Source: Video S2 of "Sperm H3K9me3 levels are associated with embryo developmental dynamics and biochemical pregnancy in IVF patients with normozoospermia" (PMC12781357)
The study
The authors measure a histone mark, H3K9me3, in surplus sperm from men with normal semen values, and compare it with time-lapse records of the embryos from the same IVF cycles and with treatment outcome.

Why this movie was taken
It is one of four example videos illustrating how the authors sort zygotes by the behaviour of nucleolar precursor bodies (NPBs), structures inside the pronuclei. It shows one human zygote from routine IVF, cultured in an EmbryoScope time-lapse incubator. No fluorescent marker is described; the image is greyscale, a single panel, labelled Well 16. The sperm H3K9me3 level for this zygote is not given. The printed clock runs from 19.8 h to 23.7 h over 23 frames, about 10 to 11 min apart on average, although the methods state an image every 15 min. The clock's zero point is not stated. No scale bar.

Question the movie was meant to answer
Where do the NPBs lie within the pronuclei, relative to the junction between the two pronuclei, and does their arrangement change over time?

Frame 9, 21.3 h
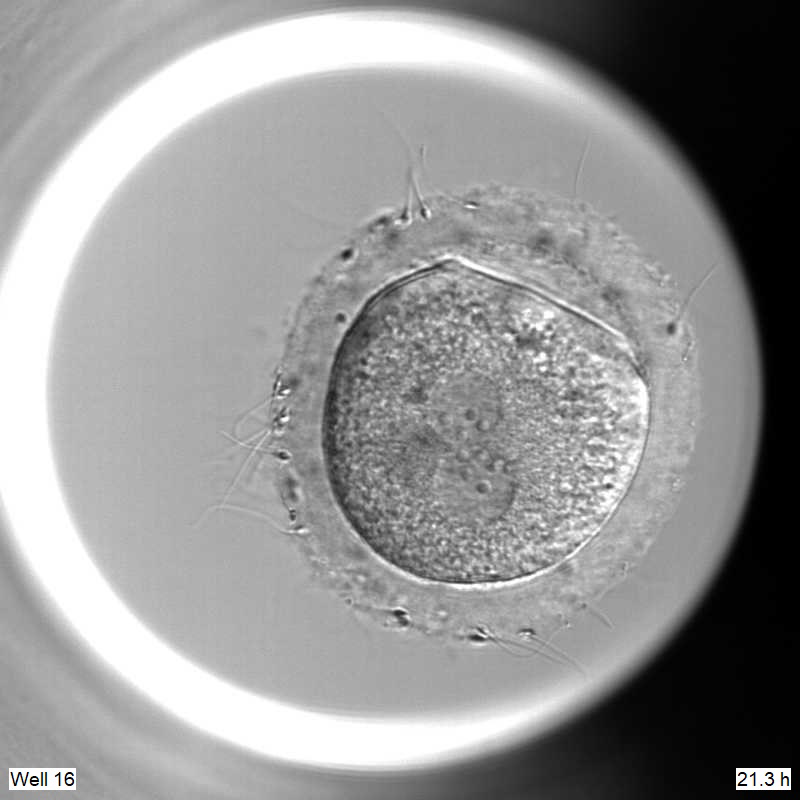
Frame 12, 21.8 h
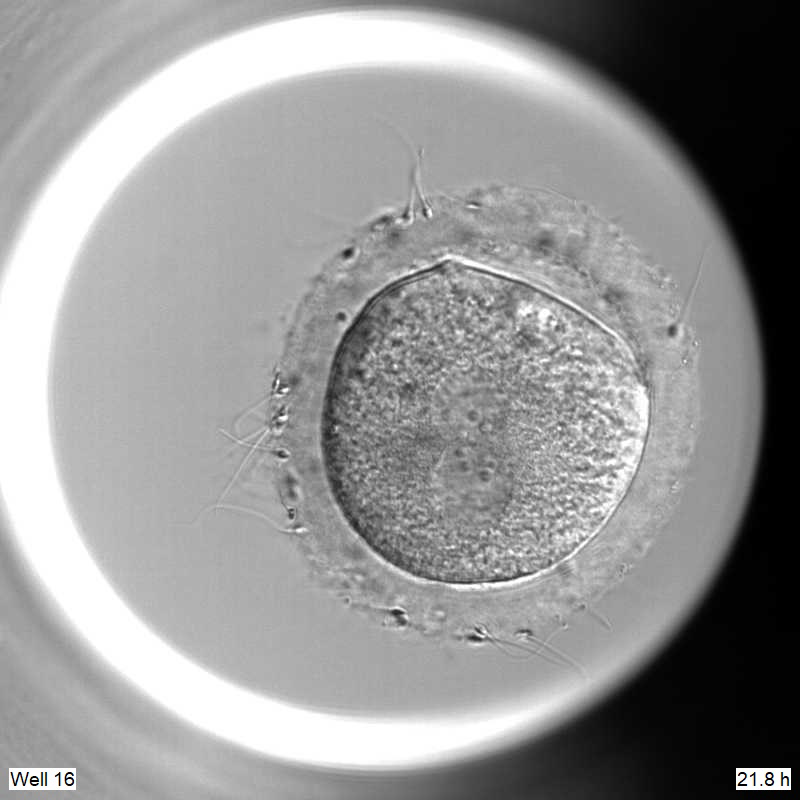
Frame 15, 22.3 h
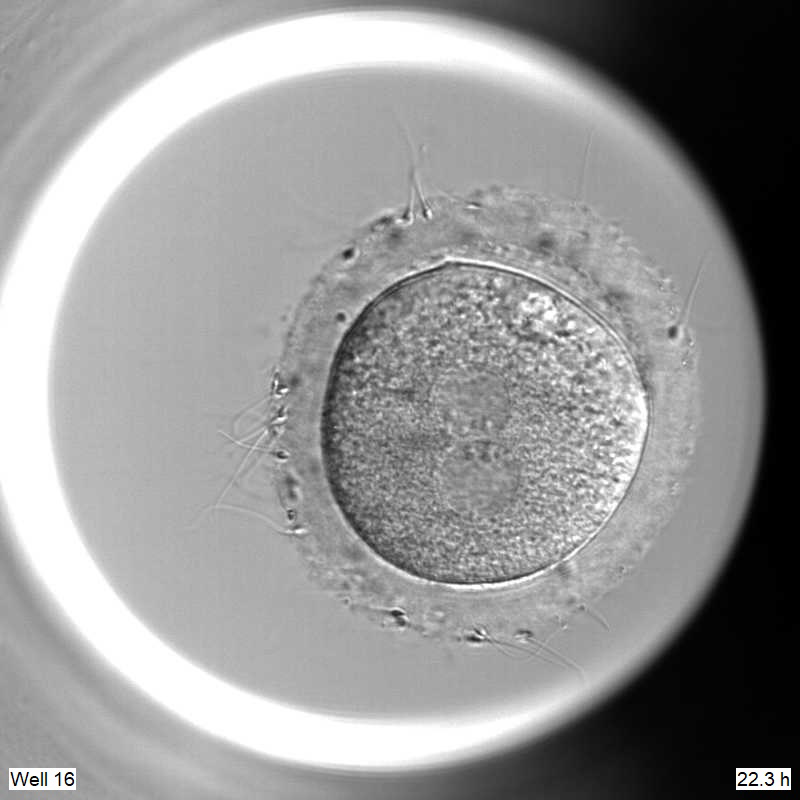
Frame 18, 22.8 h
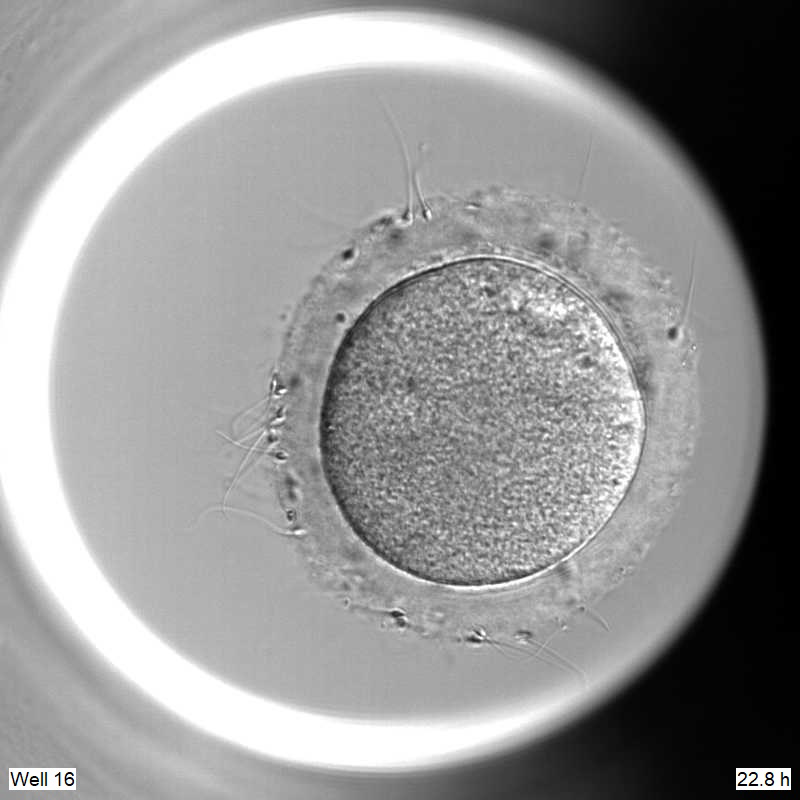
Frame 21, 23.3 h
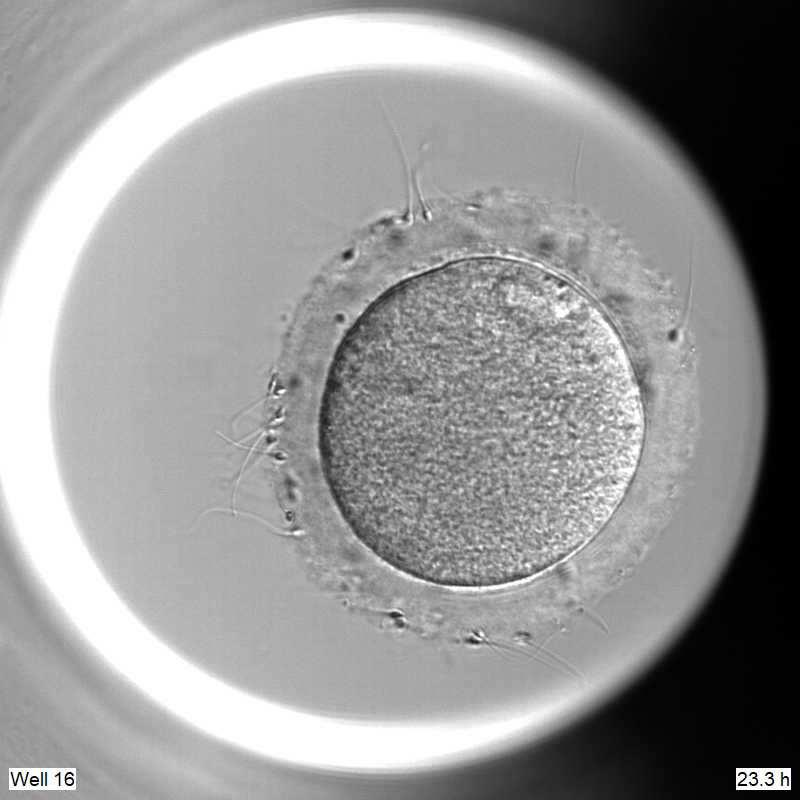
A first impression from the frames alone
The pointed cell rounds and reshapes the zona lining before the pronuclear outlines are lost. Seen: the corner, present since 19.8 h, softens by 22.3 h and is gone at 22.5 h, with the zona's inner contour following while the pronuclear areas remain visible. Established: many cells round at mitosis through cortical tension and pressure. Inference: the zygote may generate enough outward force to reshape the zona, and the rounding may start before the envelope opens. If so, outline shape could warn of breakdown. One cell cannot show that the order is regular.

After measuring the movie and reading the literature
Human zygotes round up before pronuclei fade
In three of the paper's four time-lapse movies a slightly misshapen fertilised human egg became measurably rounder while its two pronuclei were still visible, and in the fourth the egg was already round, so the test could not be made.

What these movies cannot test comes first: force, cortical tension and the moment the envelope opens. Everything below is outline shape in one focal plane.

One human zygote carries a sharp corner and a flat shoulder for about two hours, then loses both as its pronuclei fade. Its departure from a circle stays at 3.3-3.8% until 21.6 h and falls to 1.2% by 22.5 h; the corner angle drops from about 38 to 16.5 degrees. Area changes by about 1%, so the cell is mainly reshaped. The well is fixed.

Rounding starts before the pronuclei fade. Rims and nucleolar precursor bodies are still visible at 22.3 h, when over half of the misfit has gone. At 22.5 h only two ghosts remain. The last step therefore coincides with loss of sharp rims, and this counts against saying that rounding is complete before breakdown.

Two other zygotes, Wells 5 and 3, also round in the last frame with clear pronuclei. In all 3 of 3 testable zygotes the steepest fall in the record is the step into that frame. Well 7 was already round and cannot test the claim. The support is thin: Wells 3 and 5 change by one or two pixels, Well 5's zona shifts by a similar amount, and Well 3 has a nearly equal fall after fading.

The claim that the cell reshapes the zona rests on 1 zygote. Its shoulder line moved over 10 px while 49-55 tracked zona patches moved at most 1.4 px up to 22.5 h. Only the inner interface changed. The layer it crossed may be soft zona, fluid or traces of the lens-shaped space seen early under the shoulder.

The best explanation is rounding at entry into mitosis (about 70%), inferred from timing. A departing polar body, a roll of the cell, or rounding at the same moment as envelope opening remain possible.

The source paper does not discuss outline shape in what was read. Fig. 2D seems to show this zygote, flat-shouldered and later round, without comment; Fig. 1, Fig. S4 and the supplement document add nothing. The nearest paper opened, on mouse zygotes, already reports rounding at the start of mitosis and smoothing around envelope breakdown, and similar movements in some abnormal human zygotes. What remains new is a small human two-pronuclear series in which the change begins before fading. Archived multi-plane time-lapse records could test the order in many zygotes, and an envelope marker would settle it.

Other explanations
1. A polar body or fluid leaves the shoulder and the membrane relaxes (15% as sole cause). For: a lens lies under the shoulder in f1-8. Against: it is gone by about f12, before the main rounding, and Wells 3 and 5 round without a visible lens. Not testable without z-stack.
2. Rolling or focus change brings a rounder section into view (10%). For: single plane; Well 5 zona patches shift up to 2.8 px; main-movie sharpness fluctuates. Against: main-movie zona patches move <=1.4 px f13->16; sharpness is steady in Wells 3 and 5; the same stage in 3 zygotes.
3. Osmotic, handling or temperature event (3%). Against: fixed well, area change about 1%, different clock times. Culture records not available.
4. Segmentation error (<3% main movie; about 10-15% Wells 3/5). Against: main change plain by eye; direction the same in 8 tracker settings; the tracker finds Well 7's visible later distortion.
5. Rounding simultaneous with envelope opening, rims fading late only optically (25%). For: the f15->16 fall coincides with loss of NPBs and sharp rims. Against: in Well 16 over half of the misfit has gone by f15 with NPBs and rims present; Well 5 is round at f17 with sharp pronuclei. A nuclear-import or envelope marker would decide; none exists here.
Rivals overlap, so the figures need not sum to 100%.

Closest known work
PMC8713988 (opened), Graham et al. 2021, mouse zygotes: the nearest. Same: it cites 'previous reports of sudden rounding up at the start of the mitotic period', uses SD of diameters as an irregularity measure, describes shape sequences around pronuclear breakdown, and its Fig. 5 says the surface 'distorted and smoothed over around the time of PNEBD as the rounder form developed'. It reports similar movements sporadically in human zygotes with abnormal pronuclear number. Differs / left as new: human zygotes from a routine 2PN IVF cohort; rounding measured in the last clear-pronuclei frame in 3 of 3 testable cells; one long-lasting corner shared with the inner zona line. No fixed order was found in the passages read.
PMC11549291 (opened): F-actin and CHK1 in pronuclear breakdown; no outline shape in the passages read.
PMC6395754, PMC4148660 (abstracts only): mitotic rounding in cultured cells.
PMC8982894 (abstract only): cortical waves in mouse embryos.

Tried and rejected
First contour tracker failed on the other three movies and was replaced by an edge-only tracker. Texture contrast in pronuclear discs was too noisy to time breakdown, so pronuclear visibility rests on smoothed crops judged by eye, unblinded. Well 7's small dip at f17 (-0.2, its largest fall) appears with the narrow edge filter and is absent with the wider one: not counted. One zona patch was featureless and others gave false matches; redone with correlated textured patches. Shoulder values of f18-23 are noisy and unused for timing. Not runnable: z-stack, tension, envelope marker, larger cohort.

